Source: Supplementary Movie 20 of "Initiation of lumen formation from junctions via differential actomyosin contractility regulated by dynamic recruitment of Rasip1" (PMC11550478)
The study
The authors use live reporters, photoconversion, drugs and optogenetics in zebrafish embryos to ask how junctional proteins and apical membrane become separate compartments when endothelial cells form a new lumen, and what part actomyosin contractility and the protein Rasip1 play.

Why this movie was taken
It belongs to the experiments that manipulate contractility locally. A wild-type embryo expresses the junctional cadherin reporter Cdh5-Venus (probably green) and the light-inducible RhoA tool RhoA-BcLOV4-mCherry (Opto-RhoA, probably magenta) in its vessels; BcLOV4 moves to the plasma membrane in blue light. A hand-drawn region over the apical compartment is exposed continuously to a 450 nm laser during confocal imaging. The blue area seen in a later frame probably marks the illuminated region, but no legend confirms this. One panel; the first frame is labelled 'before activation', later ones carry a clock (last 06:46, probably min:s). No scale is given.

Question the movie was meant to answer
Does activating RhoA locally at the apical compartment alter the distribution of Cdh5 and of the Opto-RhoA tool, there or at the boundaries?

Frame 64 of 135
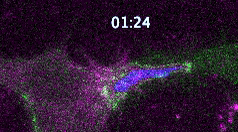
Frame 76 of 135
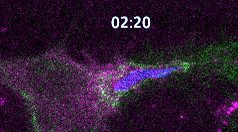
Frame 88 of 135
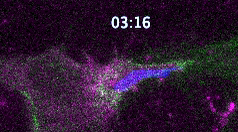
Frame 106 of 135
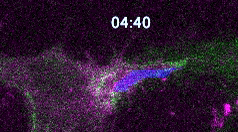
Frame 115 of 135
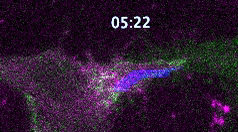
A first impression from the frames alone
Opto-RhoA accumulates most strongly beside the illuminated patch, in the Cdh5-rich zone. Frames: Opto-RhoA rises from 00:28 in the cell body at the broad end, where Cdh5 patches lie. The notes measured a gain of about 60% there by 04:26, a smaller gain (under 40%) inside the lit broad part, and a loss of about a third beyond the nucleus. The broad-end Cdh5 patches, initially separate from the tool, become overlapped by it. Knowledge: BcLOV4 should bind membrane where it is lit, so the simplest expectation is a maximum inside the region. Inference: tool captured at apical membrane may spread or be carried by cortical flow toward the junction, or the junction-rich zone may hold more folded membrane, anionic lipid or RhoA partners. If so, aiming RhoA at the apical patch would deliver it to the junction. Scattered light, cell thickness and the mild enrichment already present before activation are alternatives.

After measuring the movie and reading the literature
Light-recruited RhoA tool piles up beside lit patch
In one embryo, a light-sensitive RhoA tool aimed at the middle of a forming vessel opening also built up in the cell just beside the lit area, near the junction protein, but its lead over the lit area was brief and shrank once tissue movement was taken into account.

Opto-RhoA was meant to be recruited to the apical membrane inside a ring of Cdh5. In the single cell available (1 of 1 movie with this tool), the question is whether it went where the light was.

No control for cause exists here: no RhoA-less tool, membrane marker, light profile or moved region. Two tests I could run came out against the strong claim. When the zones move with the Cdh5 ring, the outside lead at 3-4 min shrinks (x1.20-1.36 outside, x1.26 lit broad end) and then reverses (x1.15-1.29 against x1.37). When red gain is adjusted for Cdh5 gain, inside and outside are equal.

What is seen is a redistribution. After the light comes on, tool leaves the far cytoplasm (down about a quarter at 3-4 min) and builds up at the broad end of the ring, with whole-cell signal roughly steady. In fixed zones the gain is 31-53% just outside the region and 20% in the nearest lit part. Fold gain is higher outside in 18 of 18 images from 0:42 to 4:40, but in only 4 of 9 later; absolute signal is higher outside in 13 of 30 lit images, and in none of the last 9. The maximum lay outside before light, and the largest outer gain is where the ring's Cdh5 moved in. A small early lead, before most movement, survives: x1.21-1.28 outside against x1.12 inside. Overlap of tool and Cdh5 rises from about 0.5 to 0.8.

The likeliest explanation is ordinary. BcLOV4 is activated in the cytosol, spreads mainly there, and rebinds (PMC9308134). Over a few micrometres that predicts recruitment on both sides of the border. Movement and folding of the ring end probably add to the outside. Junctional capture or cortical flow is not excluded but not needed.

The paper reports tool and Cdh5 clustering together and Fig. 7H shows the bright broad end, labelled apical from one line profile. I found no inside-versus-outside comparison in the text, figures or supplements examined.

What remains is a caution for this one cell: the tool was not confined to the apical target and overlapped the Cdh5-rich zone, so the junction effect seen in this movie cannot be assigned to apical RhoA alone. Whether this holds in other cells is unknown.

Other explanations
1. Movement, thickness or focus change alone, about 20% as the main cause. For: co-moving and Cdh5-adjusted comparisons remove most or all of the outside lead, and unlit reporter signal drifts by x1.21-1.45. Against: outside strips gain x1.21-1.28 before the main shift, with Cdh5 near flat in three of four strips; distal red falls while distal Cdh5 does not.

2. Stray light, misregistered region, or weak activation by the imaging laser, about 10%. For: the ROI-panel arrowhead in Fig. 7H seems offset by about 2 um from the other panels (by eye). Against: no light profile is available; stray light alone gives no peak outside.

3. Flow to, or special capture at, the junction driven by RhoA, about 8%. For: rising tool-Cdh5 overlap; junctional Opto-RhoA clusters in krit1 mutants, though the region was drawn on junctions there. Against: early gain precedes most ring displacement; gain is not confined to Cdh5; no excess remains after the Cdh5 adjustment (that adjustment would also hide true Cdh5-linked capture, so it does not exclude it).

4. Display scaling, bleed-through, saturation, about 2%. Against: gain and loss in the same images, bleed-through small, saturation almost nil.

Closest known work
PMC9308134 (opened in part), nearest: BcLOV4-mCherry in HEK cells leaves the lit area mainly by cytosolic diffusion and rebinding, and cell geometry and imaging depth can mimic enrichment. Different here: zebrafish vessel, RhoA-fused tool, a junction next to the target, and a brief off-centre lead. What is left as new is only this one instance of poor confinement in vivo.
PMC11564304 (opened in part): same group and tool, clusters on junctions in krit1 mutants; region drawn on the junctions.
PMC11550478 (source, opened).
Abstract only: PMC5362241 (model of junctional RhoA zones with cortical advection); PMC5477492 (local RhoA activation and actin flow); PMC10393062 (Opto-RhoGEFs in endothelium).

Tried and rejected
Repeats removed, 135 to 31. Overlay effect on red: none seen. Saturation and bleed-through: negligible. Baseline choice changes the size of the gain, not its direction. Column-integrated red: same broad-end gain. Co-moving zones and block regression on Cdh5: came out against a lasting outside excess, so the first version of this report, which gave directed outside enrichment more weight, was narrowed. Movie 13 measured as an unlit drift reference (different reporter, so a weak control); Movie 15 inspected by eye only. A numerical overlay of Fig. 7H on the movie was not possible (figure file not in the sandbox; panel appears rotated, by eye).

